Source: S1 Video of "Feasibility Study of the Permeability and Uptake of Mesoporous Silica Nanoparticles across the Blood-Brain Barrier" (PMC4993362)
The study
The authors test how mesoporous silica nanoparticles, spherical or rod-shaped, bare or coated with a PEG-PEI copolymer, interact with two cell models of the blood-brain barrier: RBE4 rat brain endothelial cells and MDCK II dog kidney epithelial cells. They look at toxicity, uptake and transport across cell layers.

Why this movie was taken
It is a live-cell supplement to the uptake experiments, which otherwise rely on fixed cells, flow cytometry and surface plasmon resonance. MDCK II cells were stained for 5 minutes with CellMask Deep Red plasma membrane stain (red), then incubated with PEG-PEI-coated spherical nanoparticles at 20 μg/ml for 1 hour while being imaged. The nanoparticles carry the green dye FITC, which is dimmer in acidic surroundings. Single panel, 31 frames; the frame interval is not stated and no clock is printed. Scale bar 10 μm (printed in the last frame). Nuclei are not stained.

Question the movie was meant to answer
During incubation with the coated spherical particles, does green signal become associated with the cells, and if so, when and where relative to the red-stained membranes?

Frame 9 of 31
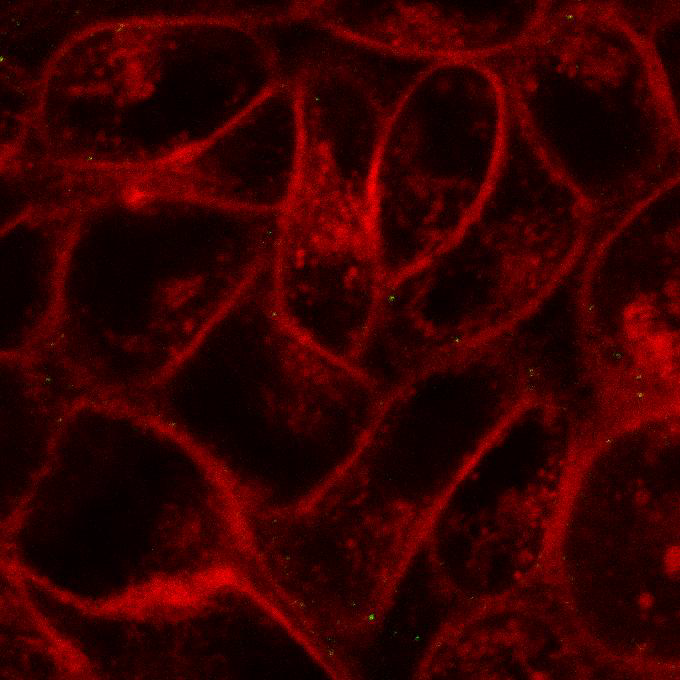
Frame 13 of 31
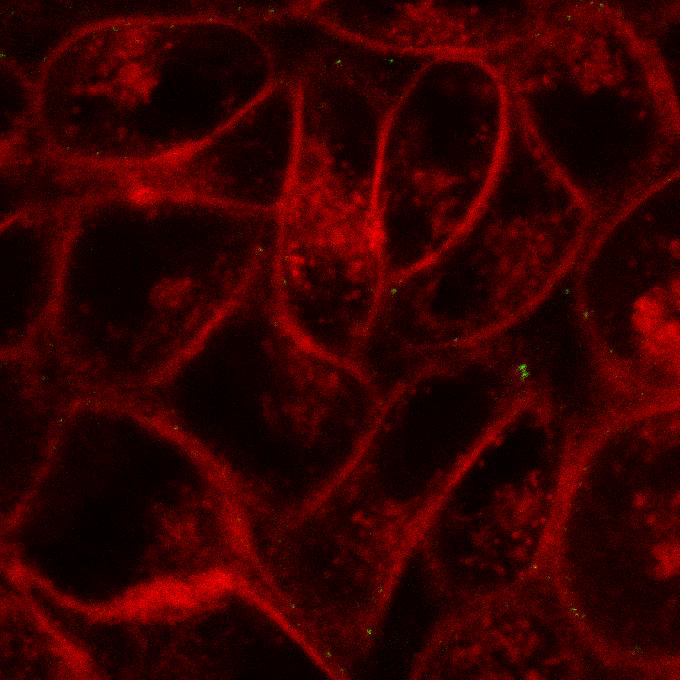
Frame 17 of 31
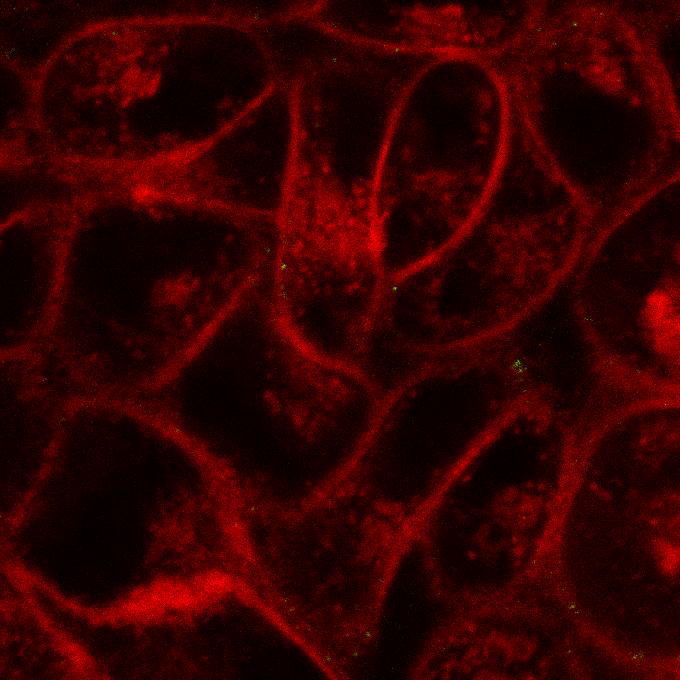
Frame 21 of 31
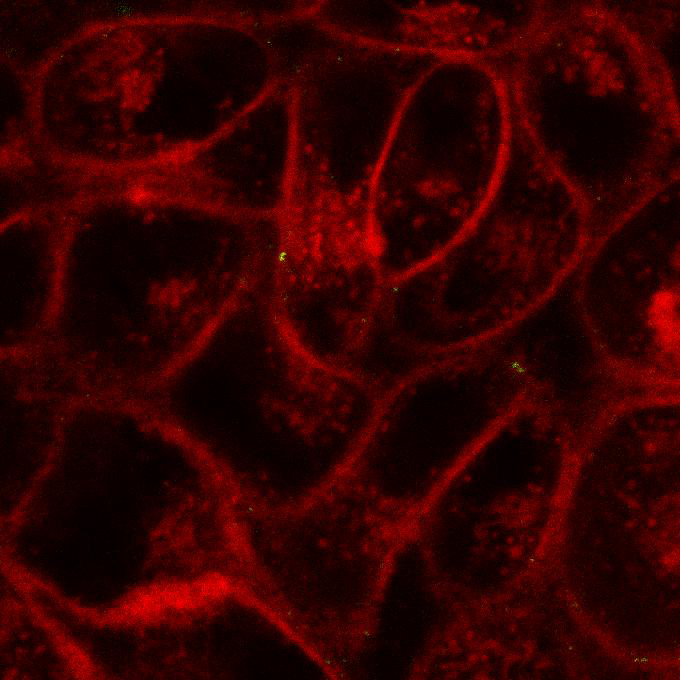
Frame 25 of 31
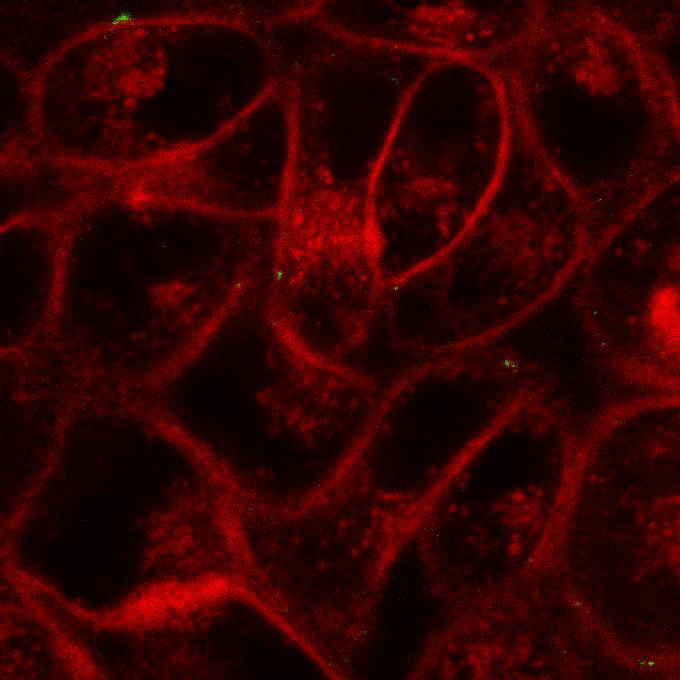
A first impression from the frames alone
Several FITC spots travel one after another in the same direction along one membrane. Frames: at least four spots creep along the same CellMask-stained border, all toward the lower end of the narrow cell, at about 0.3-0.5 µm per frame. They dim or vanish partway, while the spot at the oval cell's lower tip stays almost still, so sheet drift does not explain the motion. Inference: surface-bound cationic particles may be carried by cortical or membrane flow, as in capping, or may sit in vesicles moving beside the membrane. Fading midway would fit release, acid quenching or exit from the plane. The background does not predict a shared path with successive travellers.

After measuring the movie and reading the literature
Nanoparticle spots drift down one cell border
Five green nanoparticle spots creep in the same direction along one border of one kidney cell, but for three of the five the stained membrane material beside them also moves that way, so the cell changing shape may account for much of the motion.

What cannot be tested comes first. There is one movie, one plane, no clock, no actin label, no inhibitor and no surface quencher. Whether the particles are outside or inside the cell, and what moves them, is therefore unknown. The finding concerns one border of one cell.

What is seen is real. On the left flank of the narrow central cell, five of five hand-assembled green spots move down, by 13-28 px (1.4-3.1 µm), at 0.24-0.43 µm per frame. Automatic linking agrees: depending on settings, 5-8 of 7-10 tracks go down and 0-2 go up. Elsewhere in the field 17 tracks go down and 20 up. The field is laterally stable after frame 6. Some faint marks slope the other way late in the kymograph.

The first reader's argument against bulk motion is weaker. The reference spot at the oval cell's tip is not still; it moves up about 10 px. And the stained membrane material on the same flank often moves too. Beside three of five travellers (A, D, E) red texture moves down in all six windows tried, by 12-23, 14-19 and 3-10 px against 28, 23 and 13 px for the spots. For B the windows disagree. For C red goes the other way. The bottom border of the cell also descends about 22 px between frames 7 and 21. Slides added to the real frames were recovered within 2 px, but filling in the spots could still bias the baseline.

My best reading, at about 50%, is that particles on or beside this flank ride the cell's reshaping. Measurements against it are not trivial: C moves against the red texture, A travels twice as far as the bottom border, D moves while that border is nearly still, and windows following D gave wrong-signed values. A true cortical flow stands at about 20%, and apparent motion from a tilting or shifting plane at about 17%. Field registration does not exclude the latter.

Fading has no single form: A fades slowly, C vanishes in one frame, D brightens fourfold and then dims. Acid quenching, release and leaving the plane all remain open.

The paper captions the movie as uptake and, in the text read, never describes this motion. Its plasmon-resonance curves are interpreted as cell spreading and contraction with the same particles, which suits a reshaping cell. The nearest opened work shows cationic beads carried at actin-flow speed on fibroblast lamellipodia. What is left is a slower, unexplained instance on one epithelial border.

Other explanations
1. Cortical or membrane flow carrying particles past the border (capping-like), about 0.2. For: 5 of 5 same direction; C moves against local red; A outruns the bottom border. Against: red moves along in 3 of 5. Inhibitors and actin label needed; not available.

2. Optical plane or cell tilt giving apparent motion through sloping membrane, about 0.17. For: one plane; red patch and border change shape; C vanishes in one frame, D brightens fourfold then dims. Against: field registration stable after frame 6, which excludes lateral stage drift but not focus change or local tilt. Z-stack needed.

3. Vesicles moving beside the membrane, about 0.1. For: red excess at spots, 3 to 24, but this may be bleed-through or compression. Against: if 31 frames span the hour (inferred, about 2 min/frame), speed is about 0.12-0.22 µm/min, slow for motor runs, though sparse sampling could hide pauses.

4. Lateral stage drift or noise, about 0.03: checks.

Fading: acid quenching, release, bleaching and leaving the plane are not separable.

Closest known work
Nearest: PMC5299216 (opened, passages): poly-d-lysine-coated 1 µm beads on Swiss 3T3 lamellipodia move at 46 nm/s, the same speed as RFP-actin retrograde flow. Same: cationic particles moving directionally on a cell. Differs: free lamellipodium, beads placed by trap, inhibitors and actin label used, faster (here roughly 2-4 nm/s if frames are 2 min apart, inferred).

PMC2518865 (opened, passages): HPV particles carried along filopodia by actin flow; mentions polyethylenimine-coated beads transported along protrusions; tested outside location by acidifying a FITC signal. PMC2777510 (opened, passages): review of drifting virus motion on membranes. PMC4761886 (opened, passages): PEI polyplexes entering MDCK cells; no border drift in the passages read.

Left as new: only that five spots of PEG-PEI-coated silica share a direction on one MDCK border. No paper showing this turned up in eight searches of open titles and abstracts.

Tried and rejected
Lateral stage drift: rejected after frame 6. Focus change or local tilt: not rejected. Unconnected flashes: rejected by kymograph and by automatic linking, 5-8 of 7-10 tracks down, 0-2 up. A field-wide downward bias: rejected, 17 down and 20 up of 63. Hand selection as the source of the shared direction: largely rejected by a check. Windows that follow each spot gave inconsistent red values for B, C and D; fixed windows with six variants replaced them, leaving B undecided and C opposed. The first control, rigid shifts of a static frame, was too easy; the second added slides to real frames. The edge of the granular red patch jumped between features and was not used.

